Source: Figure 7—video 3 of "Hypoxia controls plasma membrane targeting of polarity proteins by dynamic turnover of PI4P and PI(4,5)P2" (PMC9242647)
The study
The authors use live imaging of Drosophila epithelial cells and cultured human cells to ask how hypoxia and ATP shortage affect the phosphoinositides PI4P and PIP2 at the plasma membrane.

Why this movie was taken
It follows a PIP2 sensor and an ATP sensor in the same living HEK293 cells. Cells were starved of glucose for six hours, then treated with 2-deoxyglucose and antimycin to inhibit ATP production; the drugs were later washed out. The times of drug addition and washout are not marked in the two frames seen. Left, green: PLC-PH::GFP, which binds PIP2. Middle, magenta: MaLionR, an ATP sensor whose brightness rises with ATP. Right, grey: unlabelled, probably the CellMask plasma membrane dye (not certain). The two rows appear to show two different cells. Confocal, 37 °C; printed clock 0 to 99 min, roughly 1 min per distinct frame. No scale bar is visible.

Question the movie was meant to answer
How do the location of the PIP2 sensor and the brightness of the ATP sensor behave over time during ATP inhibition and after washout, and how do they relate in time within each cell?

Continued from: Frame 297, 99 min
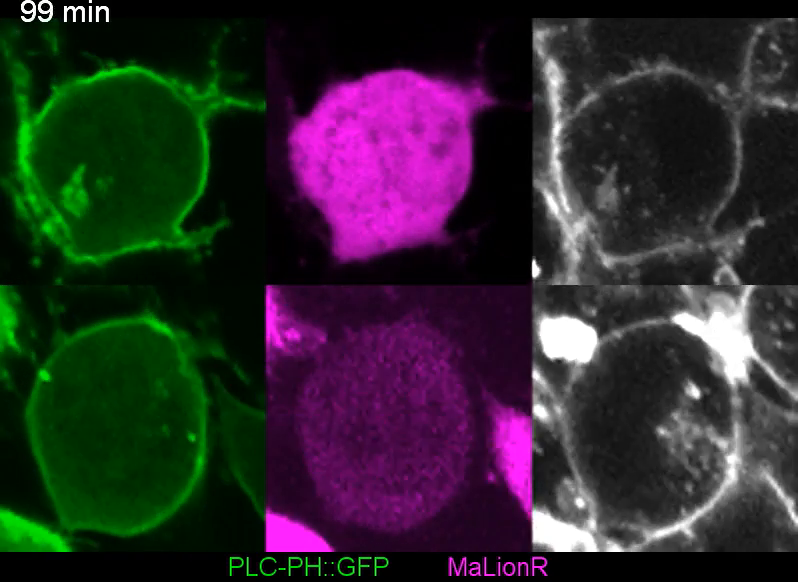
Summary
HEK293 cells keep plasma membrane PIP2 by balancing ATP-dependent lipid kinases against continuous removal. At 0 min PLC-PH outlines both cells. MaLionR falls in both from about 4 to 7 min to a low level, and the probable endosomes stop rearranging by about 8 min, yet PIP2 persists: it starts to leak into the cytosol at about 10 to 12 min, clearly fills it by 24 to 29 min, and almost no surface signal remains by 44 min. The presumed membrane dye still borders the cells, so they lose the lipid rather than the membrane. Removal probably outpaces starved kinases. MaLionR creeps up slightly from 7 to 46 min, then steps back down in both cells at 47 min, which probably marks the washout; a dye change at 54 min is probably an imaging setting. The upper cell redraws its PIP2 outline by 64 min as MaLionR begins to rise, and MaLionR is back near its starting level by 69 to 70 min. The lower cell starts to return PIP2 to its surface at about 67 min and has a nearly complete outline by 79 min, with only a modest MaLionR rise. Both keep PIP2 at the surface through 99 min.

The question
The movie answers it partly: the sequence is clear, but the mechanism and exact delays are not. In both cells the ATP signal falls first (0 versus 5 to 7 min); PIP2 loss starts about five minutes later, and most of it comes roughly 20 minutes after the ATP drop (fully dispersed at 47 min). PIP2 loss is reversible. In the upper cell MaLionR begins to creep up at 60 to 62 min, a minute or two before PLC-PH starts to return at 63 min, and PIP2 is mostly back by 65 min, when MaLionR has regained about a third of its loss. In the lower cell PIP2 returns at 67 to 79 min while MaLionR regains only about a tenth of its loss, so timing differs between cells but PIP2 always returns before MaLionR finishes rising. Unmarked drug times, partial saturation in the upper cell, the lower cell's dim signal, possible pH effects on MaLionR (its slow creep and the 47 min step need not be ATP), possible IP3 binding by PLC-PH and a sample of two cells limit the conclusion.

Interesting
1. PLC-PH enters the nucleus after it fills the cytosol, abruptly in the upper cell (32 to 35 min). In a companion movie of another cell, a PI4P sensor and a PLC-PH sensor enter the nucleus together within about a minute at 31 min, so ATP shortage probably makes the nuclear envelope more permeable rather than stopping one sensor's export. The timing is clear; the cause is a guess, and antimycin did not detectably widen the pore scaffold in another cell line (PMC12945098). Following inert GFPs of graded size during depletion, and blocking export with leptomycin B at normal ATP, would test this.

2. The upper cell's internal compartment loses its PIP2 ring, regains it at 70 to 72 min, after the surface, and collapses into a fold by 79 min. At 99 min the presumed dye also marks that fold. Recovery could drive fluid expulsion from a vacuole or closure of a surface infolding. I am confident of the sequence in this one cell, not of its identity. Extracellular dextran with three-dimensional imaging would distinguish them.

3. Both cells are rounder at 99 min than at 47 min. The upper one is not measurably rounder than at 0 min, but its cross-section is about a fifth smaller. Renewed contractility, weakened adhesion or volume loss could explain this; I am moderately sure, since only one plane is seen. F-actin and myosin markers with three-dimensional imaging, and myosin or ROCK inhibition during washout, would test it.

